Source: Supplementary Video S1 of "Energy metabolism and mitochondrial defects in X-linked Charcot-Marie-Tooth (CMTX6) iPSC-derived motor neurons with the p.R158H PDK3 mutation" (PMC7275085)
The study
The authors study an X-linked form of Charcot-Marie-Tooth neuropathy (CMTX6) caused by the p.R158H mutation in PDK3, a kinase that regulates the mitochondrial pyruvate dehydrogenase complex. They reprogrammed a patient's skin fibroblasts into induced pluripotent stem cells (iPSCs), corrected the mutation with CRISPR/Cas9 to make an isogenic control line, and differentiated both lines into spinal cord motor neurons.

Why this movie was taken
It shows the isogenic (gene-corrected, untreated) control neurons at day 32 of differentiation, as the reference for patient neurons filmed in the same way. Living neurons were stained for 45 min with 200 nM MitoTracker Deep Red, which labels mitochondria, shown here in greyscale; nothing else is labelled. Single panel, Leica SP8 confocal microscope, 63X, one image every 2 s for about 5 min. The printed clock (min:s) runs from 00:00 to 04:58. Scale bar 50 µm.

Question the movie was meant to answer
How do the mitochondria in the axons of control motor neurons behave over 5 minutes: do any change position, and if so how many, how far and how fast?

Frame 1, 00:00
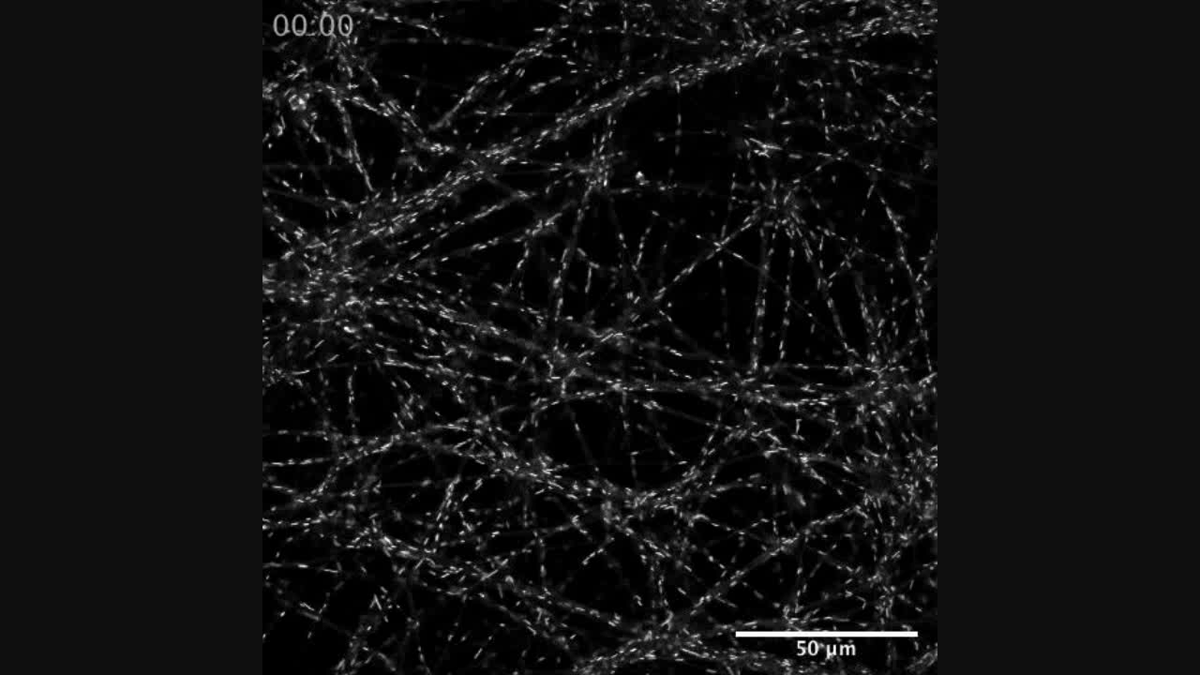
These are gene-corrected human motor neurons, whose long neurites, presumably mostly axons, run singly and in bundles that converge on crowded junctions. Only mitochondria are labelled, so the axons show up as dotted lines of organelles. Mitochondria supply local ATP and buffer calcium far from the cell body. In other neurons, kinesin-1 carries them outward along microtubules and dynein carries them back, both through Miro/TRAK adaptors, while anchors such as syntaphilin hold many in place. Moving ones typically travel at a few tenths of a micrometre to about 1 µm/s, slow enough to follow at 2 s intervals.

PDK3 restrains pyruvate dehydrogenase and so limits pyruvate's entry into the TCA cycle. The R158H mutation is reported to make the kinase overactive, which could starve transport of ATP. This corrected line sets the baseline for that comparison.

At the start, the axons are well stocked: mitochondria are separate short rods, roughly 1–3 µm long, aligned with their axons and spaced along nearly every neurite. Their bright staining suggests that they are polarised, since dye uptake depends largely on membrane potential. One frame cannot separate moving from anchored mitochondria, and with no clearly identifiable cell bodies, outward and return directions cannot be assigned.

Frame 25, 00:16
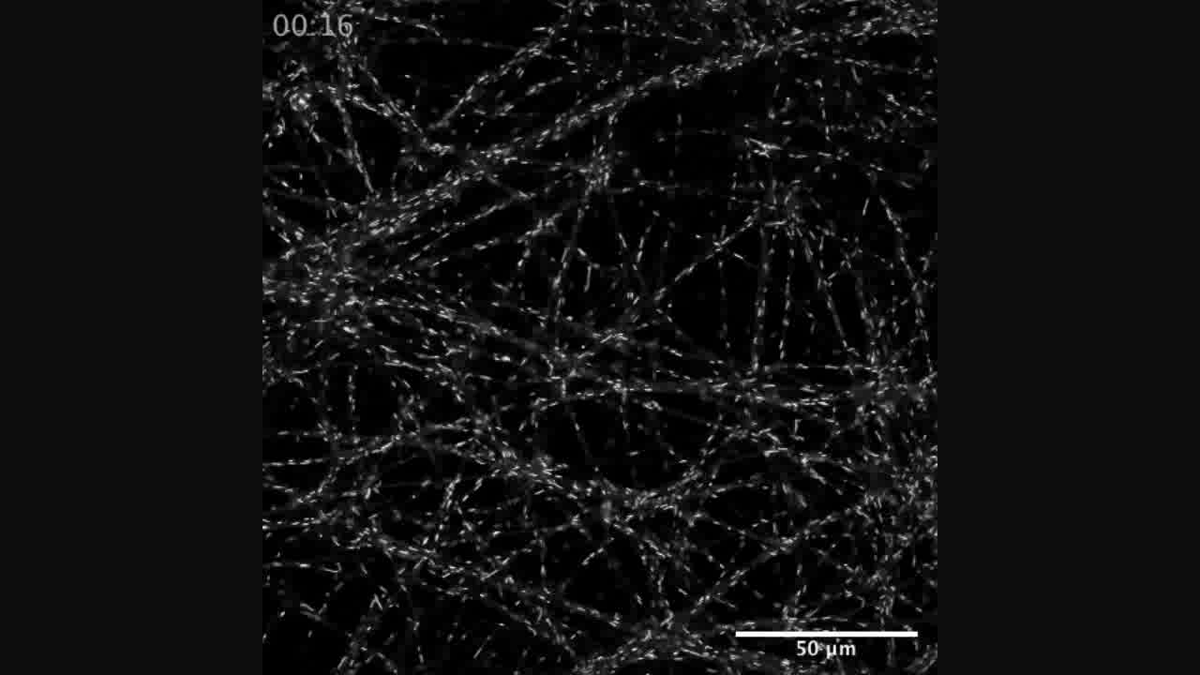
Most axonal mitochondria hold their places over these 16 s, so the larger share of the supply is docked or paused, while a few are carried along their axons. On a sparsely stocked neurite fanning from the left-hand junction, one mitochondrion runs about 10 µm toward that junction in about 10 s, close to 1 µm/s. It passes a stationary neighbour without disturbing it, then stops and slips back slightly. That speed is typical of microtubule motors, and the stop could be a motor stall or a brief tug in the other direction. The cell body is out of view, so I cannot say whether kinesin or dynein pulled it.

The neighbour and most other rods, including one long rod on a thin neurite beside the central junction, barely move, although steady transport at 0.5 µm/s would have carried them about 8 µm. Syntaphilin-type anchoring could explain this, as could motors that are attached but idle; the dye cannot tell them apart.

A bright body near one neurite vanishes within the first 4 s with no traceable path, so it probably left the focal plane and does not count as transport.

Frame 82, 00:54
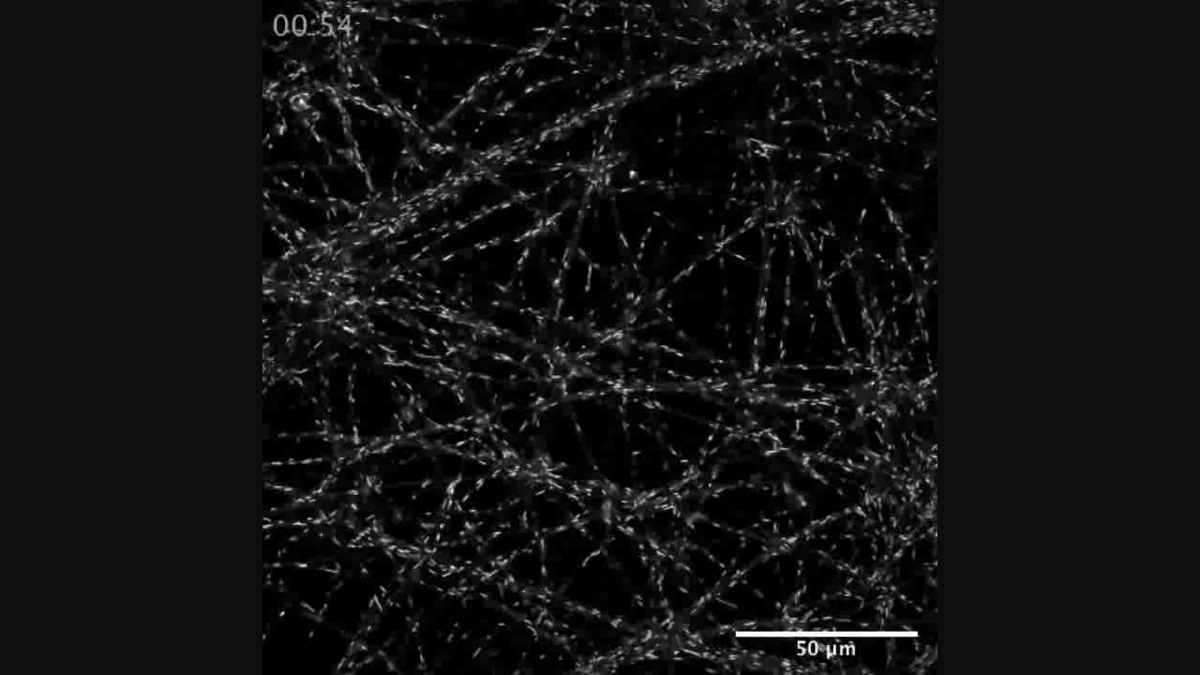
The axons now show a mixed population: a persistent stationary majority with single mitochondria being driven past it. In the neurite mesh below the left-hand junction, one mitochondrion travels about 10 µm in roughly 20 s from about 00:10, near 0.5 µm/s. From about 00:36 another creeps and then runs toward the left-hand junction along a fan neurite, and from 00:40 a third runs down a neurite of the right-hand fan at about 0.7 µm/s. The axons themselves do not shift, so the motors are moving the organelles along their tracks. Different speeds on different neurites fit different motor loads or numbers, although that is a guess.

The long rod beside the central junction and many rods on sparse neurites keep their places over the 38 s, although steady transport at 0.5 µm/s would have carried them about 19 µm. This increasingly favours docking over brief pauses, probably keeping ATP supply and calcium buffering local.

A compact bright body appears beside the upper-central junction at 00:32 and then stays nearly still. With no visible approach along an axon, it more likely entered the focal plane than arrived by transport.

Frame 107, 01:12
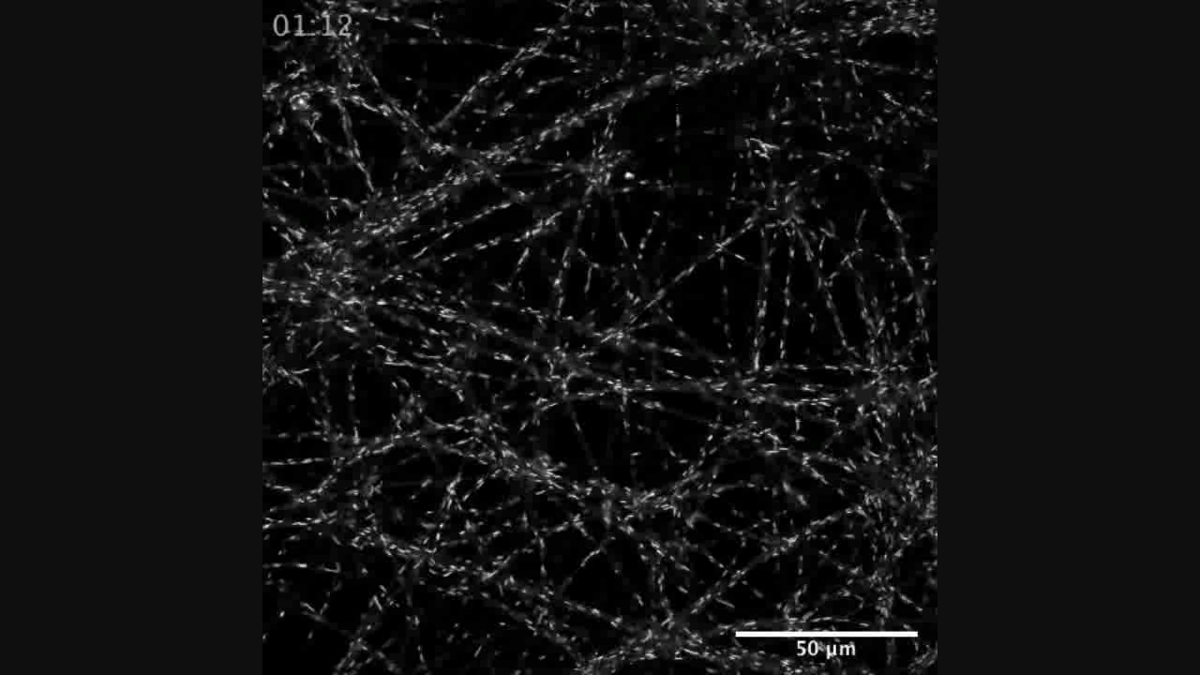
The axons keep most of their mitochondria in place while motors carry individual ones between them. On a neurite near the lower edge of the field, one mitochondrion has been running since about 00:56 and covers about 12 µm by 01:12, at roughly 0.75 µm/s and without a visible stop. It goes straight past docked rods on the same path. This suggests either that anchoring acts on single organelles and leaves the track open, or that the rods sit on different axons of the same fascicle.

After 72 s in total, many rods on thin, sparsely stocked neurites remain near their earlier positions, which favours anchoring over short pauses, although motors stalled for a minute or more could look the same. The long rod beside the central junction stays in place but is somewhat fainter at 01:12. Slight movement, a change in shape or a focus shift could each explain that, so it is no evidence of fission or departure.

The compact body by the upper-central junction shifts only about 1 µm in 18 s, so it is probably drifting or jostling rather than being carried steadily by motors.

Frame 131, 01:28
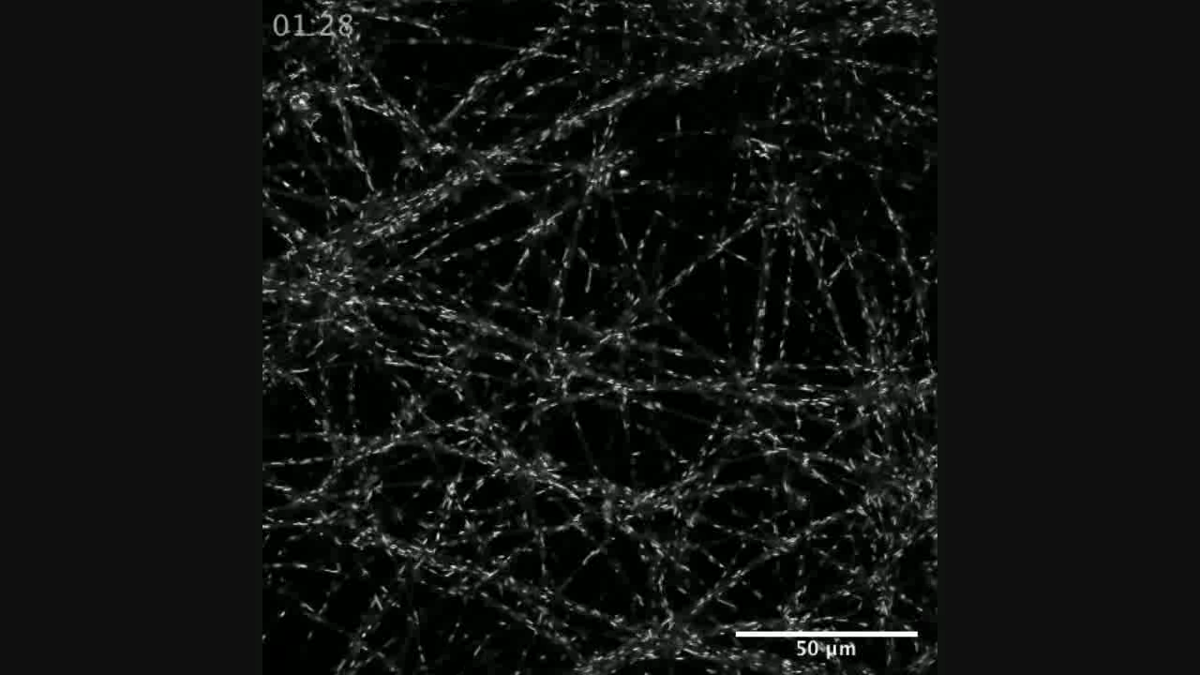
The axons remain in the same regime, mostly docked, with at least three mitochondria in directed runs. One, on a neurite above the thick upper bundle, covers about 15 µm between 01:12 and 01:28, near 0.9 µm/s, crossing a crowded stretch without stopping. The run near the lower edge of the field continues for another 13 µm at a similar pace. In the bundle running right from the central junction, a third heads toward that junction from about 01:16. Steady travel over tens of micrometres is what processive microtubule motors would produce; drift or jostling would not keep to an axon's path.

On the thin neurites between the upper-central and central junctions, rods keep nearly the same order and spacing. A long rod on a side branch there stays distinct throughout, whereas steady travel at 0.5 µm/s would have carried it about 8 µm. This again favours docking, probably through syntaphilin-like anchors, although long motor pauses are still possible.

The compact body beside the upper-central junction edges 1–2 µm toward that junction and stays bright. So small a shift fits jostling or a change in focal depth better than sustained transport.

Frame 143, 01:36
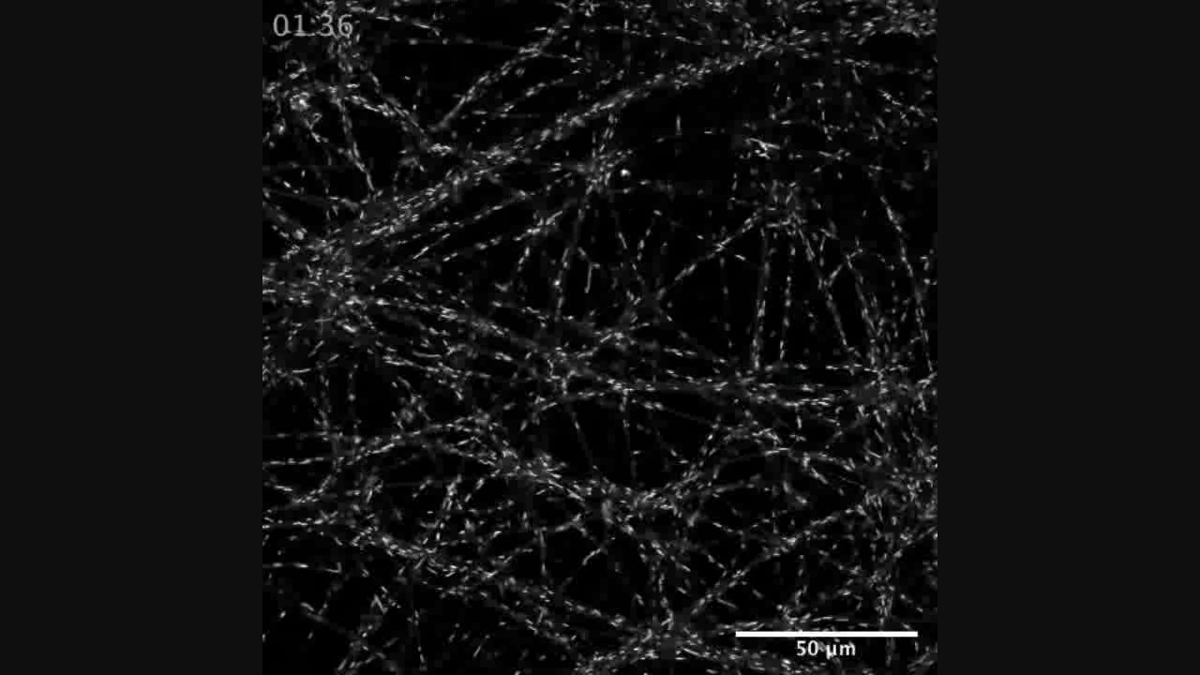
The axons stay mostly docked while motor traffic continues through them. In the bundle running right from the central junction, the mitochondrion heading toward that junction covers about 10 µm in these 8 s, slightly over 1 µm/s. Its track can be followed among crowded stationary neighbours because it keeps changing place while they do not. The run above the thick upper bundle goes about 5 µm further and ends at about 01:34, and the one near the lower edge stops at about 01:32. A run that ends beside docked mitochondria could mean capture by an anchor or a motor pause; one stop cannot show which.

The long rod on the side branch between the upper-central and central junctions and a bright punctate mitochondrion on the thin neurite next to it both keep their places. Eight seconds of travel at 0.5 µm/s would have carried each about 4 µm. On its own this interval is too short to separate anchoring from a pause, but the long rod's persistence since the earlier notes still favours anchoring.

The compact body beside the upper-central junction holds its position and stays bright.

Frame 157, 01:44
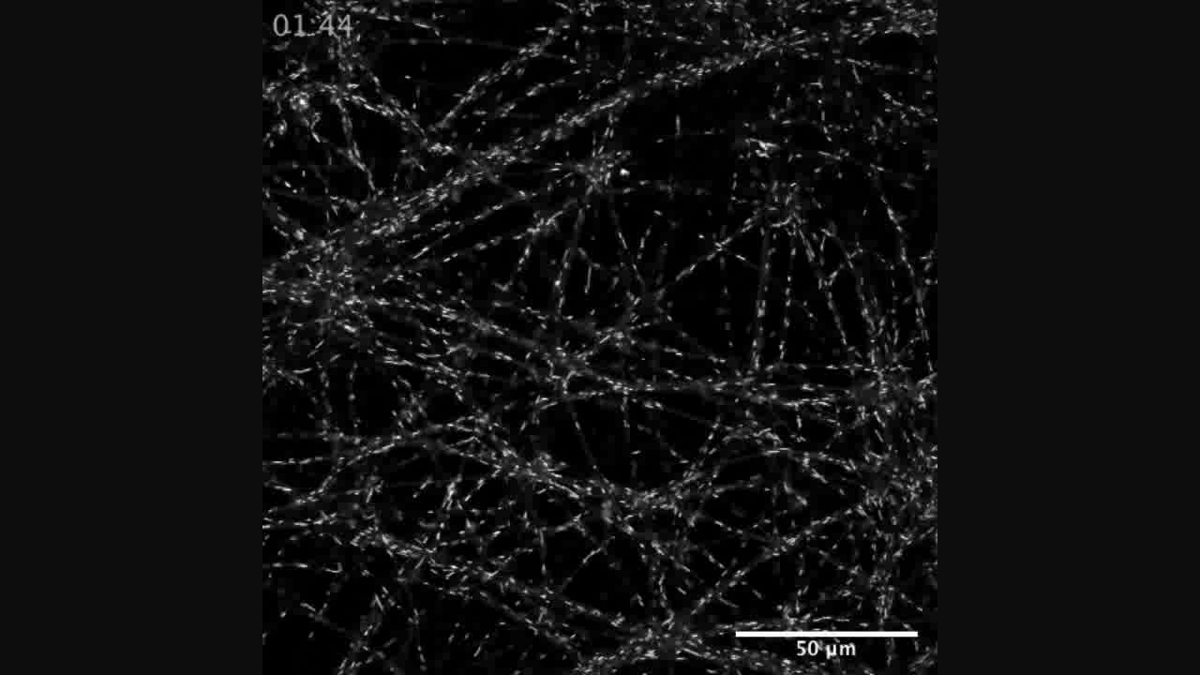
The axons remain mostly docked, with no change in overall mitochondrial distribution over these 8 s, although transport goes on within it. The mitochondrion in the bundle right of the central junction travels another 7 µm or so toward that junction, at close to 0.9 µm/s. It has now kept one direction for nearly half a minute, so this is sustained motor transport rather than a short jostle. A few such runs leave the overall pattern unchanged because they are rare beside the docked population.

The long rod on the side branch between the upper-central and central junctions keeps its position and orientation, although steady transport at 0.5 µm/s would have moved it about 4 µm. Its continued persistence adds to the case for anchoring, but does not show whether syntaphilin or stalled motors hold it.

The compact body beside the upper-central junction stays in place and bright, so it still shows no sustained motor-driven travel.

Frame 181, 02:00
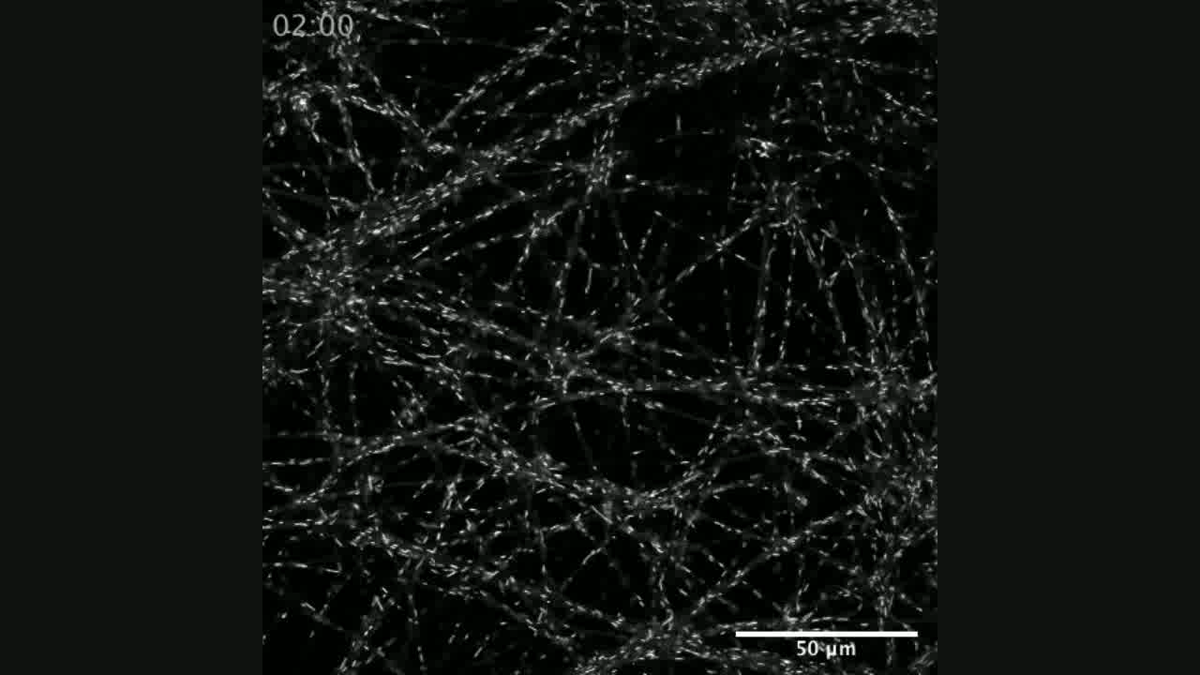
The axons keep most of their mitochondria in place as the recording reaches two minutes, while one long delivery nears its end. The mitochondrion in the bundle right of the central junction moves about 12 µm further toward that junction by roughly 01:58 and becomes hard to follow among the stationary ones. Since about 01:16 it has travelled about 40 µm at 0.9 µm/s, far enough to move local ATP supply between distant parts of an axon. On a right-hand fan neurite, a faint object also moves up toward the top of the fan at a similar speed, though I am less sure of it.

The long rod on the side branch between the upper-central and central junctions stays put and keeps its orientation for another 16 s, although steady transport at 0.5 µm/s would have carried it about 8 µm. That further favours docking, though motors stalled for a long time would look the same.

The compact body beside the upper-central junction holds still until about 01:50, shifts 1–2 µm by 01:52, then looks smaller and dimmer by 02:00. This stop-start movement fits jostling or drift in depth, although a brief motor pull cannot be excluded.

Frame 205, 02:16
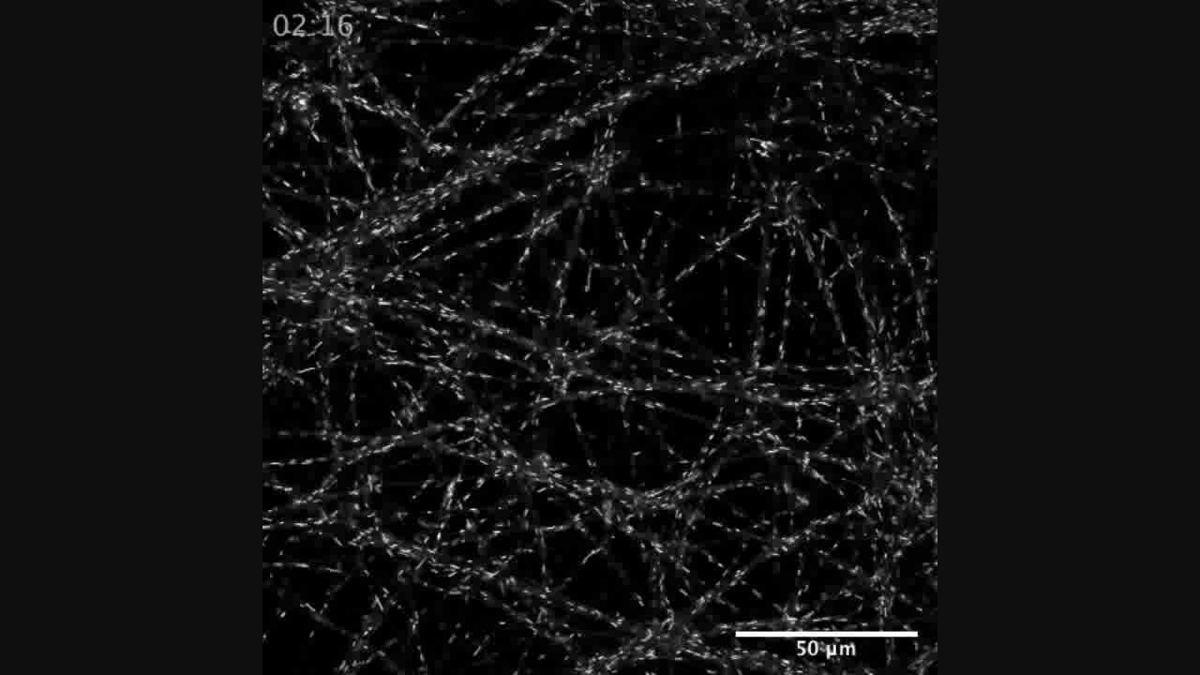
The axons keep most of their mitochondria in place while two new runs proceed and one docked organelle shifts. On the thin curved neurite below the bundle right of the central junction, a mitochondrion travels about 14 µm up toward that bundle, near 0.85 µm/s. In the thick upper bundle another moves away from the left-hand junction at about 0.65 µm/s. Just below the left-hand junction, a long oblique rod that had been still slides about 2 µm along its own axis. It may have been released briefly from its anchor or pulled against it, so docking here need not be permanent.

The long rod on the side branch between the upper-central and central junctions holds its position and orientation, although steady transport at 0.5 µm/s would have carried it about 8 µm. Having stayed put since at least 01:12, it is more likely anchored than briefly paused.

The compact body beside the upper-central junction is bright at 02:06–02:08 and missing by 02:12, with no visible track away along an axon. It most likely left the focal plane, which supports the earlier view that it was a loosely held or floating object rather than axonal cargo.

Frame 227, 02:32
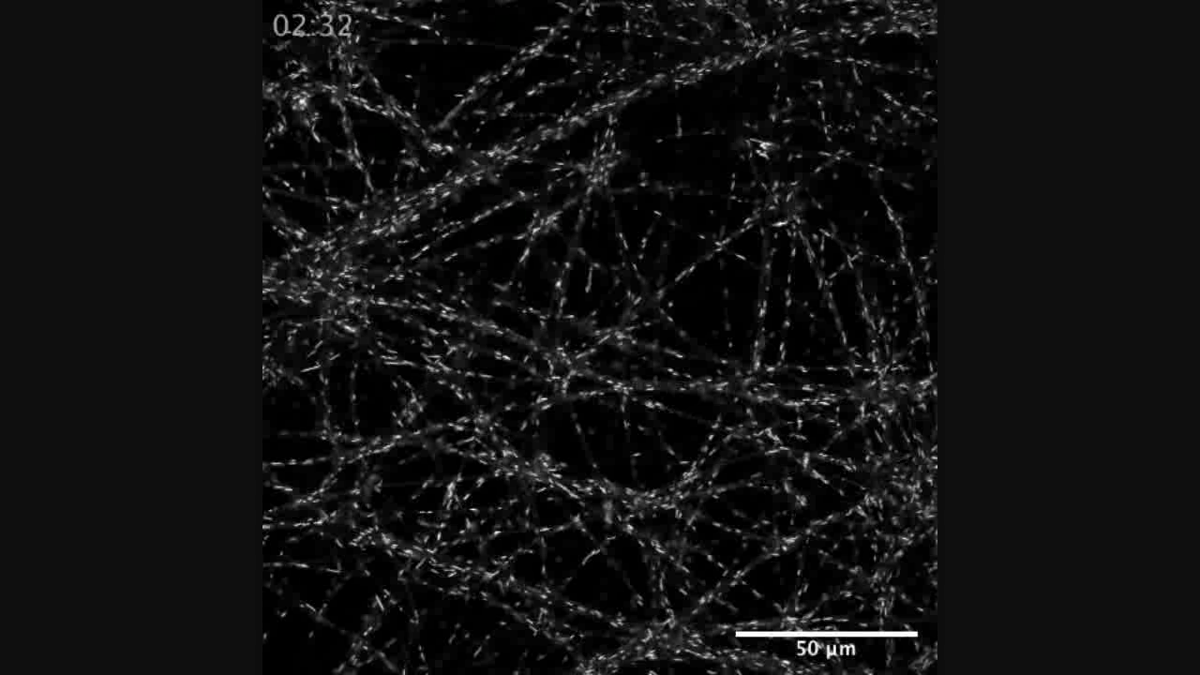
The axons keep most of their mitochondria docked past the two-and-a-half-minute mark, with steady traffic through the docked population. The mitochondrion in the thick upper bundle moves another 10 µm or so away from the left-hand junction. From about 02:26 a new one sets off along a thin neurite in the mesh below that junction, at about 0.8 µm/s. The long oblique rod just below the junction shifts about 1 µm more, comes to rest by about 02:22 and then stays still. Its move of about 3 µm in 20 s is much slower than the free runs, which fits a short slip between two held positions.

The long rod on the side branch between the upper-central and central junctions holds its place for another 16 s, whereas steady transport at 0.5 µm/s would have carried it about 8 µm. A bright cluster of mitochondria above the right-hand fan also stays put, so this stability is not confined to one branch. Both fit anchoring, which would keep ATP supply local.

The crisper pattern at 02:32 affects the whole field, so it indicates neither recovered membrane potential nor new movement.

